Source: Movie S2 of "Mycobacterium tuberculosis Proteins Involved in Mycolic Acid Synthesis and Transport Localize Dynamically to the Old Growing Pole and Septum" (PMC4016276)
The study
The authors express fluorescent fusions of Mycobacterium tuberculosis proteins involved in making and transporting mycolic acids, the major lipids of the envelope, in the non-pathogenic model M. smegmatis mc2 155, and film live bacteria to ask whether mycolic acid production is coordinated with cell elongation and division.

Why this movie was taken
It follows one of the enzymes, the reductase MabA, with GFP fused to its N-terminus and expressed from a plasmid under an acetamide-inducible promoter. A companion movie shows GFP alone as control. Bacteria grow at 37°C under an agar pad with a low dose of inducer (0.02% acetamide); the clock starts after about 3 h of pre-incubation on the pad. Wide-field microscopy. Left panel: bright field shown in red, merged with GFP in green. Right panel: GFP channel only, same field. One frame per hour, 00:00 to 16:00 h on the printed clock. Scale bar 5 µm.

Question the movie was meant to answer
When GFP-MabA begins to be made, where in the cell does its fluorescence appear, and does its distribution change as the bacteria grow and divide?

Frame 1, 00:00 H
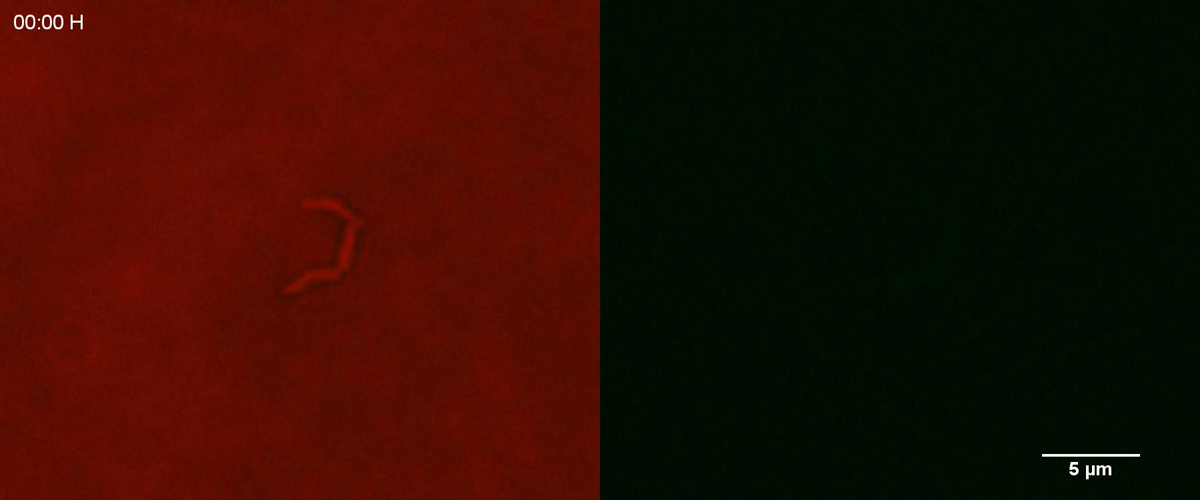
The subject is *Mycobacterium smegmatis*, a rod that encloses itself in an envelope rich in mycolic acids, very long fatty acids that form the inner part of its outer membrane. MabA works early in this supply line: in the FAS-II cycle it reduces the β-ketoacyl chain carried on an acyl carrier protein, using NADPH, as each two-carbon unit is added. Later enzymes finish the mycolate, and MmpL3 transports it across the plasma membrane. From other work, mycobacteria insert new wall mainly near their poles, with the old pole usually growing faster (PMC10928101), and build a septum near mid-cell before dividing. An enzyme serving this growth could therefore gather at poles and septa, or simply diffuse through the cytoplasm; GFP-MabA tests which, with GFP alone as control.

At the start, a single bent filament about 8–9 µm long lies under the pad. Its two sharp kinks suggest two or three sister cells still attached end to end after the abrupt "snapping" typical of mycobacterial division, although a bent single cell cannot be excluded. GFP-MabA is only just detectable, as a faint diffuse trace along the lower and middle segments and not clearly in the upper one, so the low acetamide dose is probably only beginning to yield mature fusion protein. The native MabA, unlabelled, is presumably already at work.

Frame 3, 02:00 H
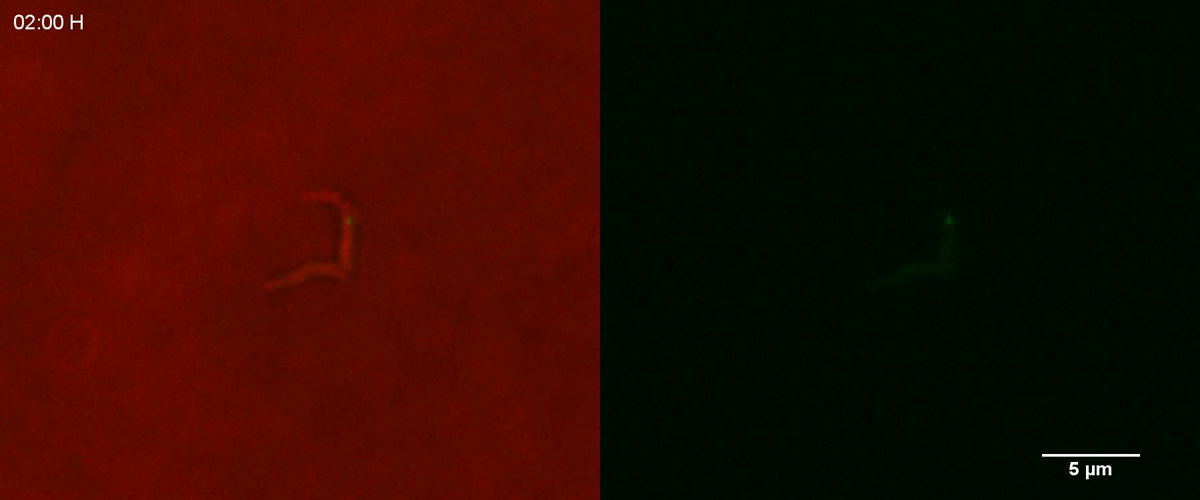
The bacteria have begun to make detectable GFP-MabA, and it is unevenly distributed from the start. A faint signal at 01:00 is stronger by 02:00, as expected while induced fusion protein accumulates and matures. It fills the middle and lower segments diffusely, as a soluble cytoplasmic enzyme would, but also forms one focus at the upper end of the middle segment, beside the junction with the upper segment. The focus holds its place and brightens over the hour, so it is probably a pole or septal site where MabA gathers, perhaps with FAS-II partners; a polar aggregate of the fusion is also possible.

The upper segment stays dark. In one continuous cytoplasm the diffuse pool should spread, so this favours attached sister cells with separate cytoplasms. The lower segment lengthens from roughly 3 to 4 µm, mostly outward at its free end, while the upper one barely grows. The dark sister may therefore be less active, or may lack the plasmid.

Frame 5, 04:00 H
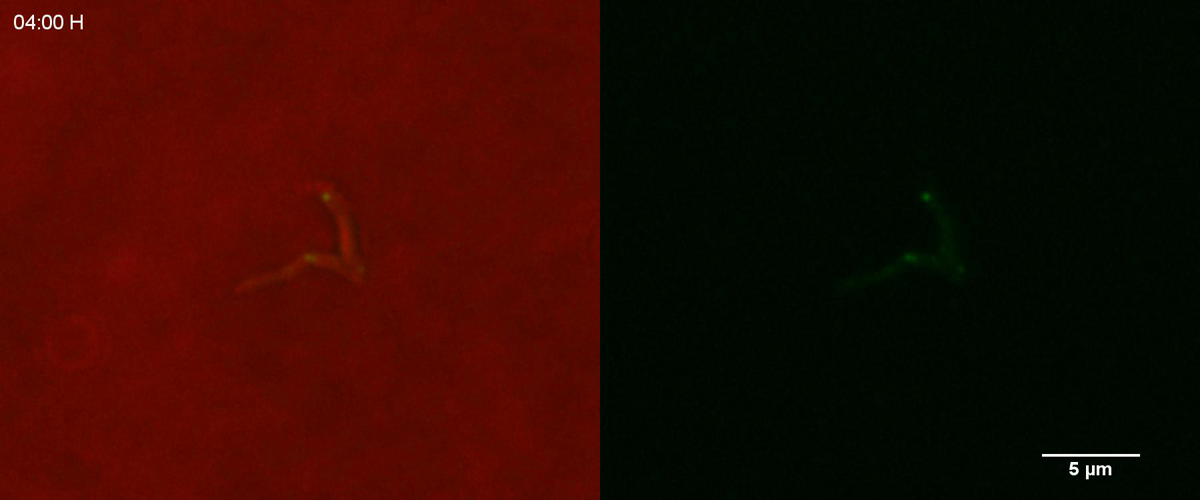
The two fluorescent sisters keep elongating, and GFP-MabA now gathers at several sites while its diffuse cytoplasmic pool also brightens. The middle cell's focus stays near its upper end as the distance from focus to lower junction grows from about 2.7 to 4.2 µm. It therefore travels with the pole, as expected if MabA is retained near the growth machinery, though a pole-trapped aggregate could also be carried along.

The lower cell lengthens from roughly 4 to 6.5 µm. A second focus appears inside it by 03:00 and strengthens by 04:00, nearer the junction end than the free end. This could be an off-centre pre-septal site, but no constriction is visible. A weaker patch marks the junction, where the sisters' ends now splay and slightly overlap, supporting separate cells with new poles.

At the other junction, the middle cell's focus-bearing pole pushes past the end of the dark upper sister and begins to lie alongside it, which again fits two separate cells. The dark sister shows little growth and remains non-fluorescent. It looks fainter, but so do the other cells, so this is loss of focus and not loss of its contents.

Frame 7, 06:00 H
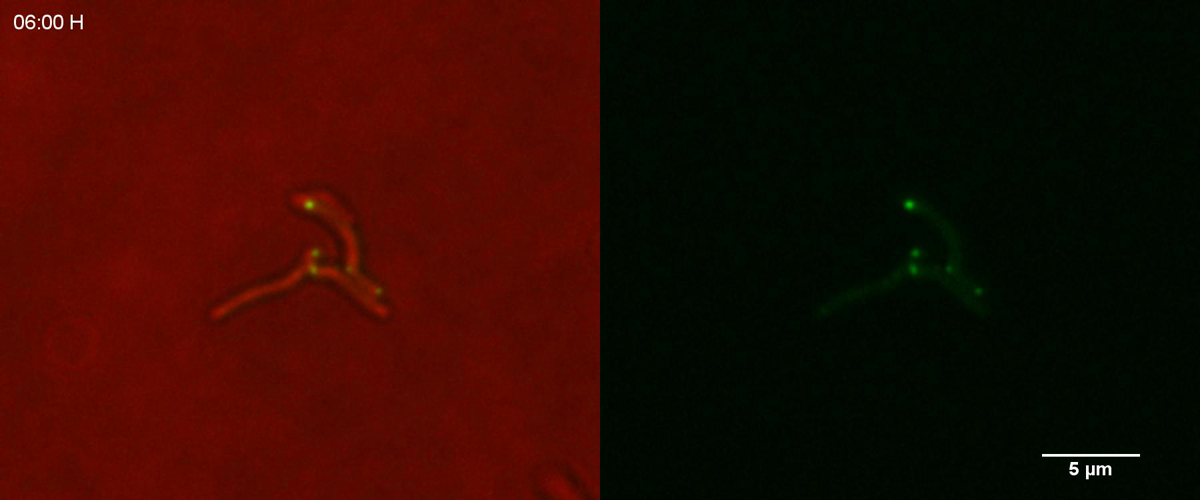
The lower cell appears to divide at the site where GFP-MabA had already gathered, handing a focus to each new pole. Its single focus resolves into two by 05:00, and by 06:00 they lie about 0.8 µm apart, as one daughter's tip projects past the other at a sharp bend, like the snapping separation described earlier. This supports the pre-septal interpretation and weakens that of a random aggregate; MabA may be retained where septal wall becomes polar wall. The two arms together lengthen from about 6.5 to 10 µm, so growth continues through division.

The middle cell keeps its bright polar focus, and a focus strengthens at its opposite end. Another appears between them by 05:00, possibly a septal site, though the neighbouring daughter overlaps there. These foci brighten more than the diffuse pool, partly perhaps through sharper focus.

The dark sister, still non-fluorescent, lies side by side with the middle cell's upper end, and its outline sharpens together with those of the other cells.

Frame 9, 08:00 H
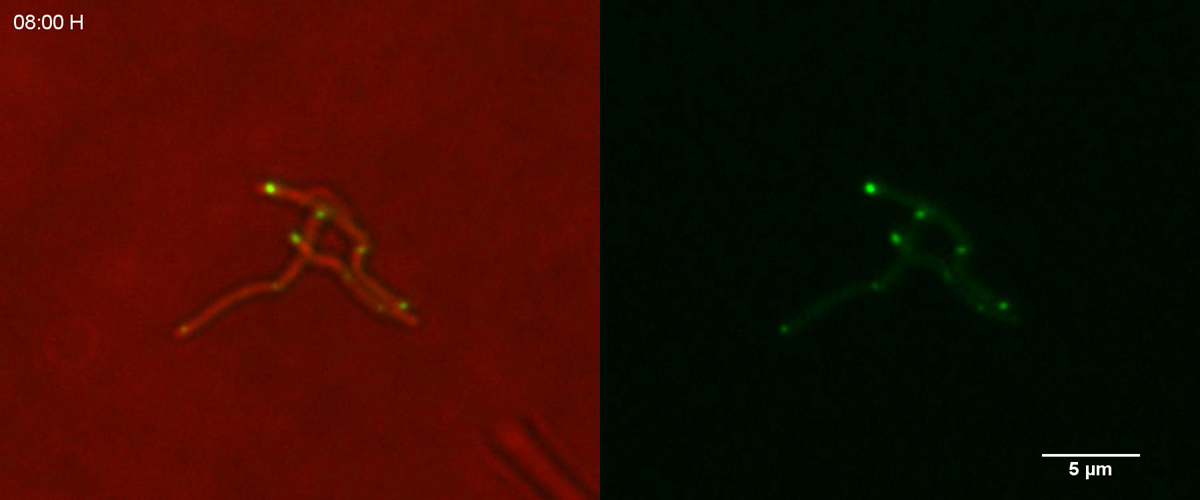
The daughters of the lower cell have now fully parted, and GFP-MabA marks both ends and the middle of at least one of them. Their new poles have pushed past each other and cross, each with a focus at its tip, and those foci have moved from about 0.8 to 1.8 µm apart. The outer daughter has grown from roughly 6 to 9.5 µm. By 08:00 a discrete focus stands at its free pole and another near mid-cell, at a slight bend, probably the next septal site. This repeats the sequence that preceded the last division.

The middle cell keeps its two polar foci as its ends move apart, and a clear focus sits between them at a new kink, suggesting that it too is dividing. The weaker spot seen nearby at 06:00 probably belonged to the overlapping inner daughter, because a faint spot persists at that place, about 1.4 µm from the kink and along the daughter's body.

MabA thus seems recruited to sites of wall synthesis, with a diffuse pool remaining. Sharper focus at 08:00 makes exact arrival times uncertain.

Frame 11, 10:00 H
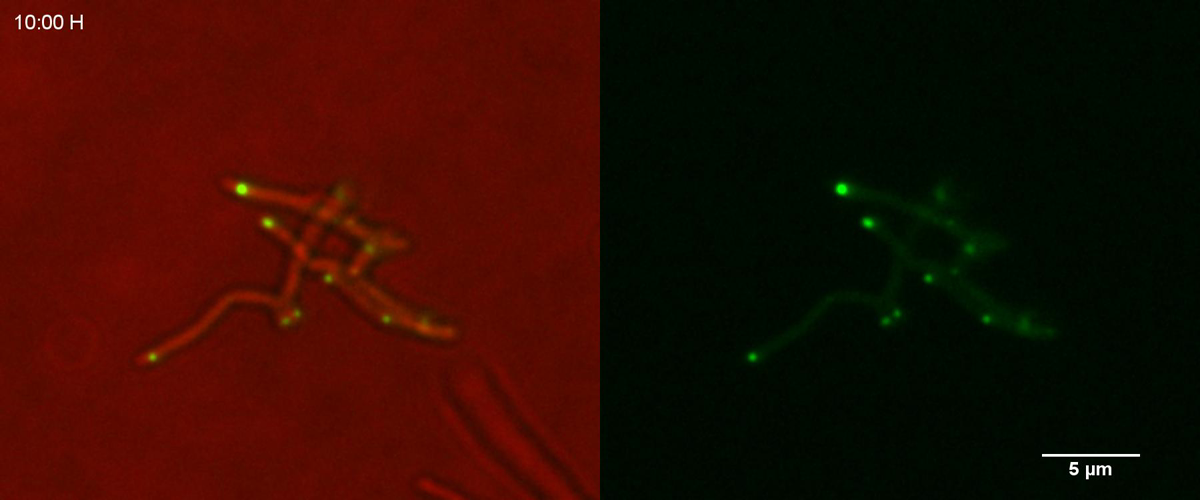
The outer daughter now divides where GFP-MabA had marked its mid-cell, so a second generation repeats the same sequence. The single focus becomes a close pair at 09:00. By 10:00 the two foci sit about 0.7 µm apart at the tips of arms meeting at a sharp bend, each probably a new pole inheriting part of the septal MabA. The arms together have grown from roughly 9.5 to 15 µm. The earlier lower-cell division showed its paired foci at 05:00, about four hours before.

The middle cell's kink also opens: one end projects past the other, with a focus beside it, supporting division there. In the inner daughter, two spots now lie where one was seen, probably another septum separating, though overlap leaves this uncertain.

The brightest focus rides just behind its advancing pole, consistent with subpolar growth or a trailing aggregate. The crossing daughter's blurred polar focus has probably lifted out of focus rather than dispersed.

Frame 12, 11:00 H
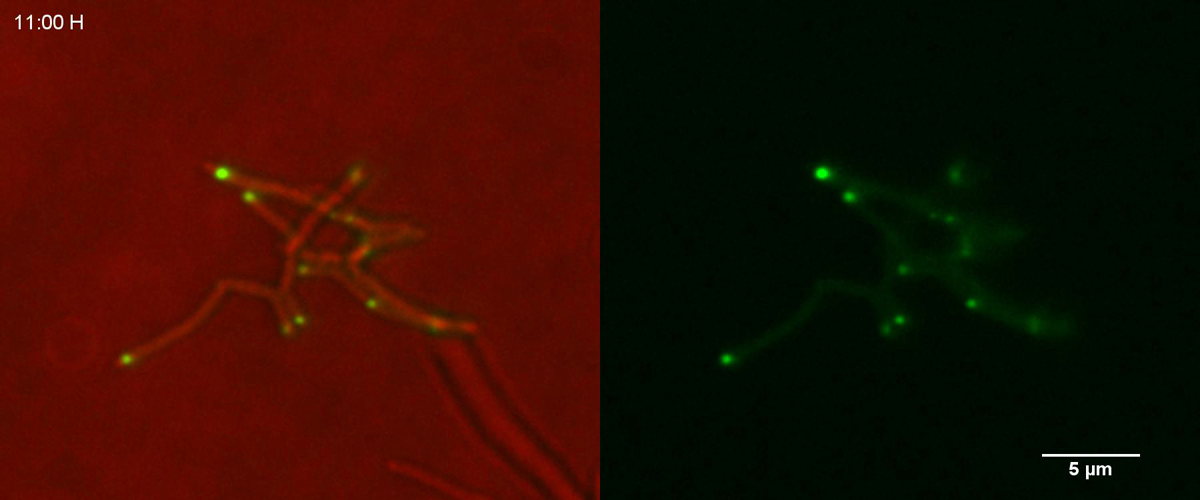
The colony spends this hour mainly elongating, with GFP-MabA staying at the cell ends as they advance. The outer daughter's free pole, the middle cell's brightest pole and the inner daughter's free pole each move outward by roughly 1.2–1.7 µm, carrying their foci. These displacements combine growth with sliding as cells push on their neighbours.

In the lineage that divided last hour, the two sister tips now lie side by side as a fork beyond their bend. Their foci stay about 0.7–0.8 µm apart, so each new pole retains its MabA even though they have not yet moved further apart.

Along the middle cell's long arm, a close pair of foci about 0.8 µm apart stands where only one faint spot was visible. It may be another septum resolving into new poles, although overlapping cells and changing focus could also explain it. The crossing daughter's blurred polar focus persists and moves outward with its tip, supporting defocus rather than dispersal.

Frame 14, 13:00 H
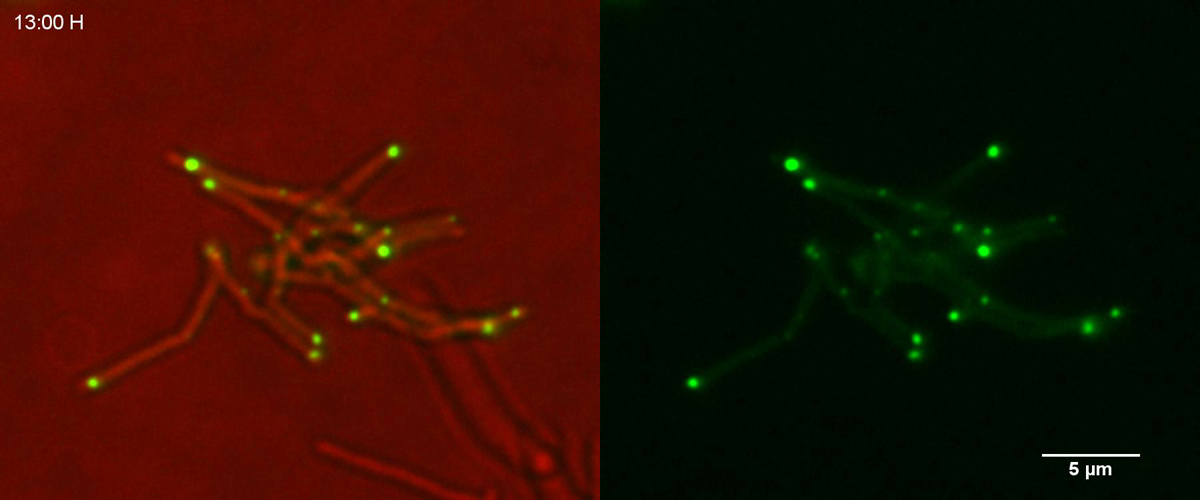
The outer lineage begins another division while sister cells from the last one keep elongating. Its bend sharpens into a V by 12:00 with only a hazy patch, and by 13:00 GFP-MabA resolves there as two touching foci, probably new poles. Paired foci appeared in this lineage at 05:00 and 09:00, so the roughly four-hour rhythm continues. Each V arm also carries a faint spot, the outer one's near mid-length, perhaps an early site for the next septum.

The fork's tips advance about 1.3–2 µm side by side and keep their foci, so new poles probably grow too. The close pair near the middle cell's long arm separates from about 0.9 to 2.2 µm, strengthening the case for parting poles.

The crossing daughter's polar focus returns sharp and bright, confirming that it had defocused. Better focus probably exaggerates the brightening elsewhere, but the repeated polar and septal placement argues against random aggregates.

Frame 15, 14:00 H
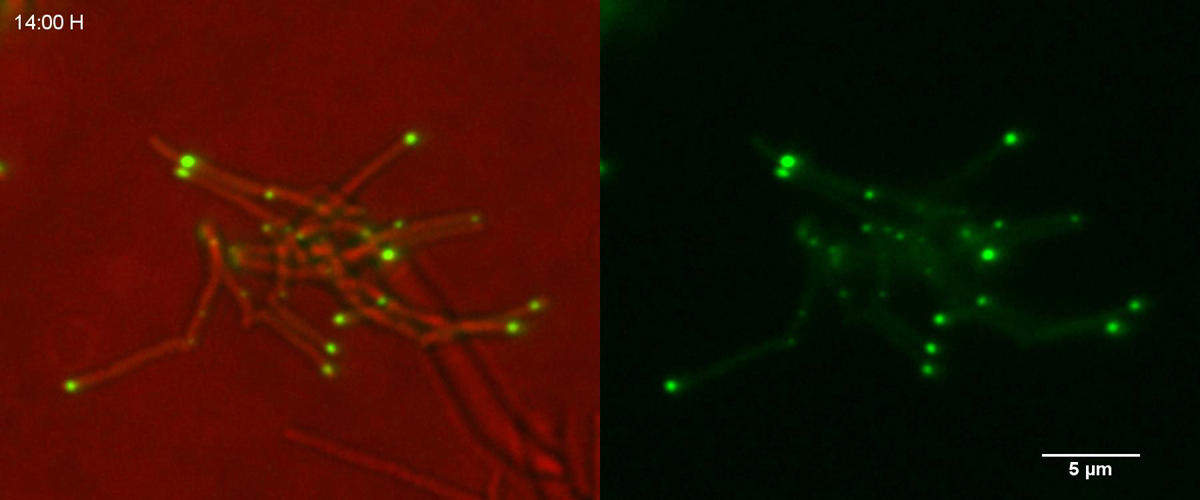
Cells spend this hour mostly elongating, with most polar GFP-MabA foci travelling outward by about 1–1.3 µm. New poles keep parting: the fork's foci separate from about 0.8 to 1.1 µm, and the touching pair at the V's apex opens from about 0.4 to 0.7 µm, supporting the third division in this lineage. The outer V arm has a faint spot at its bend and now a second about 1.5 µm nearer the apex; either could be an early septal site. The inner V arm shows an exception: a short tip now projects at its kink, as after snapping, but carries only diffuse signal, so some poles may part without a visible MabA focus.

The brightest focus behaves differently, which qualifies the earlier view that it rides just behind its pole. It moves only about 0.3 µm while the tip beyond it extends about 1.4 µm, so their gap widens from roughly 1 to 2.2 µm. That tip holds diffuse GFP-MabA at nearly the level of neighbouring cell bodies, so it is unlikely to be the dark sister. Wall is probably growing beyond a focus that has become a lagging aggregate, although another expressing cell could overlap there. The neighbouring focus advances about 1.5 µm, drawing alongside.

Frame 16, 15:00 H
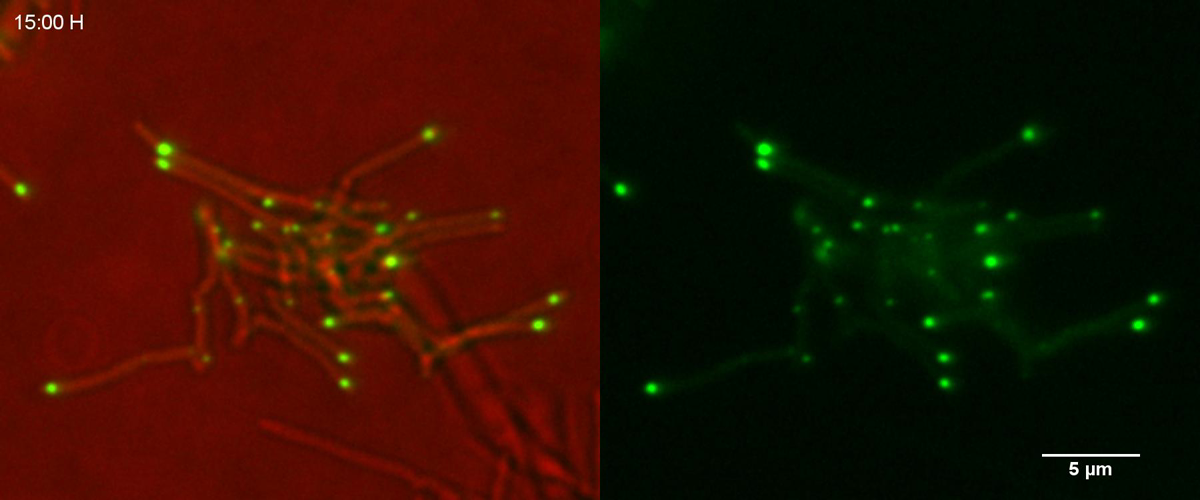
The outer V arm now appears to divide at the bend where GFP-MabA had already gathered. The bend sharpens to nearly a right angle, one tip projects past it with the brighter spot beside it, and a very faint partner lies about 0.9 µm away. This comes only two hours after paired foci marked the V's apex, so the four-hour rhythm does not hold for every site; this septum may have begun before the previous sisters parted. Nearer the apex, the same arm kinks close to its second spot, possibly the next site.

New poles continue to separate: the apex pair opens from about 0.7 to 1.1 µm and the fork's foci from 1.1 to 1.3 µm. The inner V arm's projecting tip advances about 1 µm and still has no focus. Another kink, in the cells behind the far outward pair of poles, deepens into a V with only diffuse signal, so it could be division or buckling under crowding.

The brightest focus advances about 1.3 µm, about as far as the tip beyond it, so their gap stays near 2 µm. This cannot tell polar retention from an aggregate carried along as the whole cell moves.

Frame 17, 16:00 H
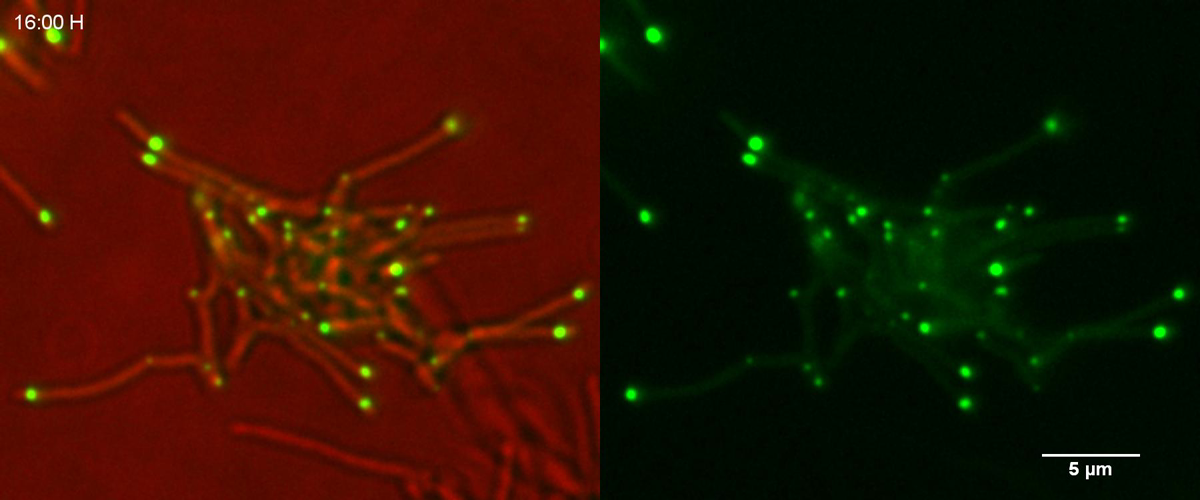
The colony ends the movie still elongating and dividing, with GFP-MabA at most visible cell ends. At the kink left undecided at 15:00, behind the far outward pair of poles, two foci now lie about 1.4 µm apart, favouring division over buckling. The outer V arm's faint partner is also clearer, supporting division at its bend, and nearer the apex a short tip now projects from this arm with a focus on it, so its second spot probably marked a further division. The inner V arm's tip has advanced another 1 µm without a focus, so MabA clustering does not mark every growing or newly parted end.

Sister poles keep parting, the fork's foci from about 1.3 to 1.6 µm. Faint spots appear at gentle bends in the outermost lower cell and the upper outward-growing cell, possibly early septal sites. Cells of a neighbouring microcolony entering the field also carry bright foci at or near their ends.

The brightest focus advances about 0.6 µm while the tip beyond it gains 1 µm, so the gap widens again to about 2.4 µm, favouring a lagging aggregate.

Overall, MabA concentrates at most poles and probable septa and passes to new poles, with a diffuse pool remaining. This fits mycolate synthesis coupled to growth and division, but the GFP-alone control and proof that the fusion is active lie outside this movie.

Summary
*M. smegmatis* elongates near its poles, builds a septum and separates by snapping. MabA, a FAS-II reductase, helps make the long acyl chains of the mycolic acids needed for the new envelope. At 00:00 the founders, probably attached sisters, showed only a trace of diffuse GFP-MabA. By 01:00–02:00 two segments held a clear diffuse cytoplasmic pool and one had a polar focus; the third stayed dark. An off-centre focus appeared in the lower cell by 03:00, became a pair by 05:00 and flanked a sharp bend at 06:00, indicating division. The outer daughter repeated this sequence: a mid-cell focus at 08:00, a pair at 09:00 and sister tips by 10:00. Further pairs appeared from 13:00 to 16:00, at intervals that were not always four hours. Most polar foci moved outward with their poles and brightened, while dimmer foci accumulated inside the colony. One newly projecting tip had no focus from 14:00 to 16:00. By 16:00 the colony was crowded and still growing. MabA thus probably concentrates where envelope is made and usually passes to both new poles, while some remains diffuse.

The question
The movie answers this in large part. GFP-MabA first appears as a diffuse pool, then also as a focus at one cell end (00:00–02:00). Its distribution then follows the cell cycle: internal foci form, become pairs and end up at new poles (03:00–06:00, 08:00–10:00, 13:00–16:00), while older poles keep theirs. Polar enrichment is clear at 10:00, 14:00 and 16:00. Septal placement is inferred from bends and later separation, because no septum or membrane is labelled. Hourly frames, changing focus and overlapping cells blur the timing. In the companion movie of GFP alone, fluorescence fills the cells evenly: no spot exceeds the neighbouring cell body by more than about 1.3-fold, against up to about 6-fold here, so GFP itself does not produce the foci. Aggregation and fusion activity cannot be judged from this movie.

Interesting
1. The lower cell's free end moved outward by 02:00, yet no focus was visible there at 06:00; one appeared by 08:00, after the septal foci. The inner V arm's tip advanced about 1 µm per hour from 14:00 to 16:00 without one. Visible MabA clustering may not be required for polar growth. In a companion movie with mCherry-Wag31, one founder pole carried strong Wag31 from the start but little GFP-MabA for hours after a probable septal focus had formed. Confidence is moderate, because defocus, low expression or sliding could mislead. Test: z-stacks with a fluorescent D-amino acid or trehalose probe for new envelope.

2. The brightest focus lagged about 2 µm behind the apparent tip from 14:00 on, and that tip held diffuse GFP-MabA, so it is not the dark sister. In the Wag31 movie a polar MabA focus sat only 0.2–0.3 µm inside the Wag31 signal, so a 2 µm lag is more than subpolar retention would give. An aggregate left behind by growth is likelier than before, but another expressing cell may overlap. Confidence is low to moderate. Test: a membrane label, FRAP and co-imaging with Wag31.

3. A neighbouring rod without visible foci, and with barely detectable diffuse signal, advanced its tip about 2.6 µm from 14:00 to 16:00, while a fluorescent pole advanced about 2 µm. Expression probably varies through plasmid loss or uneven induction, and growth does not need the fusion. Confidence is moderate. Test: a constitutive second-colour plasmid marker, or tagging *mabA* at its own locus.

